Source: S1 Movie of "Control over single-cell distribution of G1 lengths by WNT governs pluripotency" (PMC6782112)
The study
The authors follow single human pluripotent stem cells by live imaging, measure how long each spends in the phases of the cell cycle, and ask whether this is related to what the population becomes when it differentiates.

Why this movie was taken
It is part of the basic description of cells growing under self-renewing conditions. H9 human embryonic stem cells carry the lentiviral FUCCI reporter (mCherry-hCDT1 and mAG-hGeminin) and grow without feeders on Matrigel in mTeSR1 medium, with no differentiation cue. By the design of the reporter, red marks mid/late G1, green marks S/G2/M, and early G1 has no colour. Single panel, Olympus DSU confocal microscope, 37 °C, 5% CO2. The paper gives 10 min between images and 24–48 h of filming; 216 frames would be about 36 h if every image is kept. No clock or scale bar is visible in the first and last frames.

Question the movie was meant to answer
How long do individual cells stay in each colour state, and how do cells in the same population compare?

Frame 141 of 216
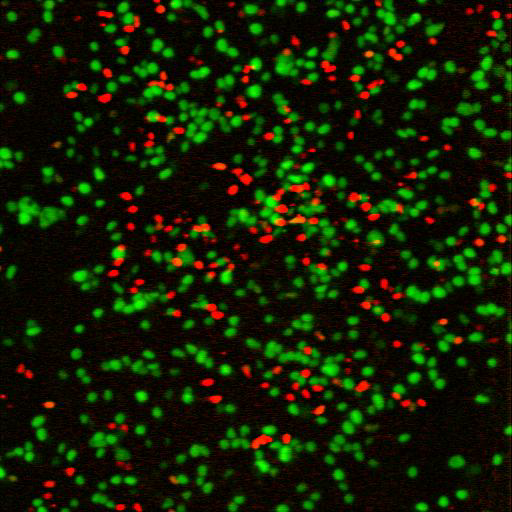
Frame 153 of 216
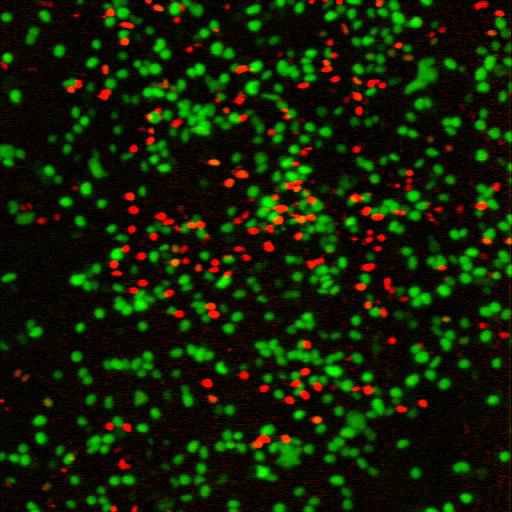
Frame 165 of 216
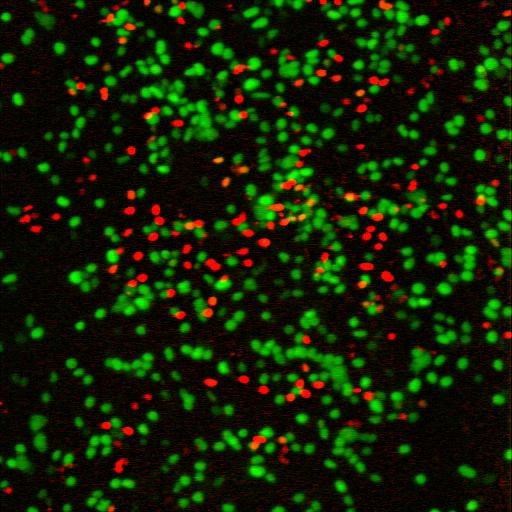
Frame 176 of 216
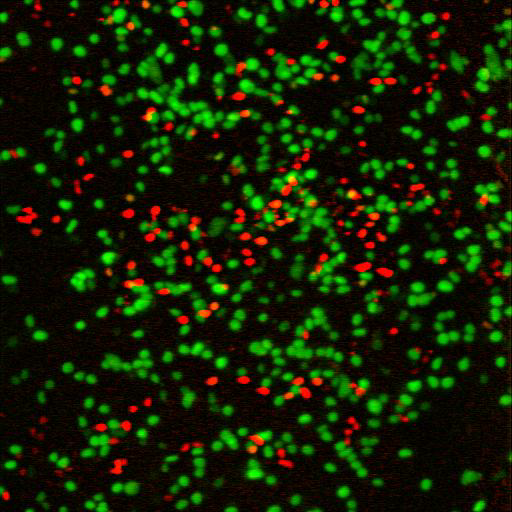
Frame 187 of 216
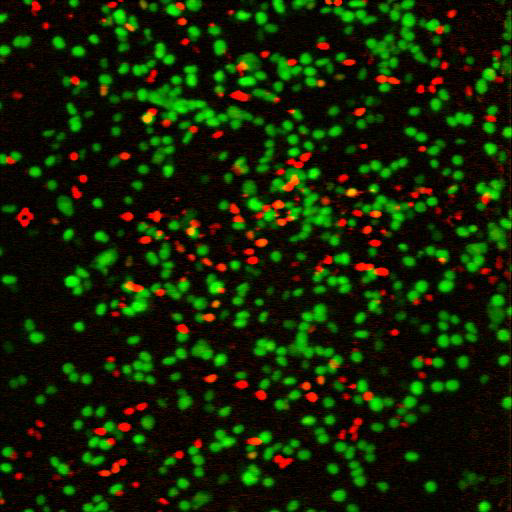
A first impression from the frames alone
An isolated cell seems to hold CDT1 without geminin for about 14 h, to the end of filming. A small CDT1 nucleus is nearly stationary and can be picked out in successive sampled frames from about 130 to 216. It gains no obvious geminin while cells around it enter S phase or divide. About 86 intervals of 10 min make roughly 14 h, and this is a minimum because its exit is not seen. That lies well beyond the middle half of tracked cells (8-12 h) and near the longest checked cell (about 16 h). Its small size and failure to move on fit a prolonged G1, a quiescent-like pause, early spontaneous differentiation or a dying cell that keeps stable mCherry. The reporter alone cannot separate these. Continuity between sampled frames is inferred from position and isolation.

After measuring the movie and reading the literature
Long-lasting red "G1" cell may be dead
One stem-cell nucleus keeps its red "G1" colour for almost 18 hours without turning green, but its sister fell to pieces about three hours after birth and it then stopped growing, so it may well be a dead cell keeping a stable red protein rather than a cell resting in G1; no death marker was recorded to settle this.

The decisive test, a death or arrest marker, cannot be run on this film, so what follows is a judgement about one cell.

The observation holds. A small CDT1-positive nucleus can be followed in all 107 frames from 110 to 216, with no geminin. At 10 min per frame, confirmed by the clock on S2 Movie, that is at least 17.7 h. One step, 129 to 130, is large (8 px), but there is no other red object it could be.

Its origin changes the reading. A diffuse, mitotic-looking green cell gives way at frame 110 to two red daughters. Around frames 127-142 the sister breaks into pieces. In the same interval our nucleus stretches and jumps, then rounds up, and from about frame 134 its area and red slip by about 20%. Of 31 normal-sized nuclei that later turned green, none had a red ratio as low as its 0.91; counting all sizes, 2 of 34 did, both tiny. The sister's fragment is still red at frame 214, about 12 h after separating, so red without green need not mean a living G1 cell.

Several results weaken the case. Stretching as strong as an aspect ratio of 0.45 occurs in 17 of 187 nuclei that later turned green, and a similar jump in 6 of 33 track ends, so neither marks death by itself. The object moves like its neighbours (0.62 against 0.77 px per frame), not like loose debris. It remains compact. The paper's own Fig 1A has one G1 near 18 h among 114, and Fig 3C shows a sister pair of about 11 and 18 h, so a completed G1 of this length has a precedent.

I put death with persistent mCherry at about 65% and living long or arrested G1 at about 30%. The cause of either is untested, and quiescence or differentiation has no specific support. The first reader listed a dying cell among the options, so the interpretation is partly supported.

Paired daughter death in hESCs is known (PMC4110749). The paper scores G1 from red on to green on, so a never-green object should give no completed value; I found no evidence that it distorted the published lengths. Nothing can be said about how often this happens: one pair was traced. What remains is a modest caution: check the sister and the growth of a persistent red object before calling it a long G1. A death dye or transmitted light, then cleaved caspase-3 and p21, would decide.

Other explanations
1. Living cell in long or arrested G1: about 30%. For: intact, compact, moves like its neighbours; completed G1 lengths near 18 h exist in the source (one outlier of 114 in Fig 1A; a sister pair of about 11 and 18 h in Fig 3C). Against: no gain of red or area, and a sister that fragments. Subtypes (quiescence, differentiation, damage arrest) cannot be separated; no marker.
2. Two cells in turn at one site: about 3%. Only the 129-130 jump allows it.
3. Focus or saturation artefact: about 2%. Neighbouring green nuclei are sharp.
4. Silenced geminin reporter: negligible; T2A construct, green mother.

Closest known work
PMC4110749 (opened at selected passages) is the nearest: time-lapse of hESCs in which both daughters die after 62% of first and 40% of second post-plating divisions in normal cells, with a similar trend on Matrigel. Same: death soon after division, often of both sisters. Different: low-density replating, no FUCCI. Left as new: only that a red-only object of one such pair can persist 17.7 h and look like a long G1 in this movie.
PMC6782112 (source, opened): completed G1 up to about 18 h, correlated between sisters; no censored or dead cells found.
PMC6411485 (abstract only): mitotic errors and rapid apoptosis in hPSCs; not tested here.
PMC3774768 (abstract only): CDT1 level separates G0 from G1 in mouse immune cells; bears on the quiescence rival.
Searches for dead cells retaining FUCCI red gave no direct match; that fluorescent proteins can outlast the cell is established knowledge.

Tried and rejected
Splice, drift, bleaching: rejected. Independent repeat: impossible, S2 and S3 are crops. Floating corpse: not supported; steps equal neighbours'. Shape change alone as a sign of death: rejected as non-specific, 17 of 187 controls. Position jump alone: non-specific, 6 of 33. The reader's "8-12 h middle half" does not match Fig 1A (box about 5-7 h) or the Fig 3A mean of 6.3 h. First follower lost the object at the jump; rerun with a wider gate. Automatic tracks swap in crowded areas, so the comparison sets are approximate. Track 1109 (frames 135-216, red-only, still growing, ratio 1.42) is a better candidate for a living long G1, but was not traced by hand.

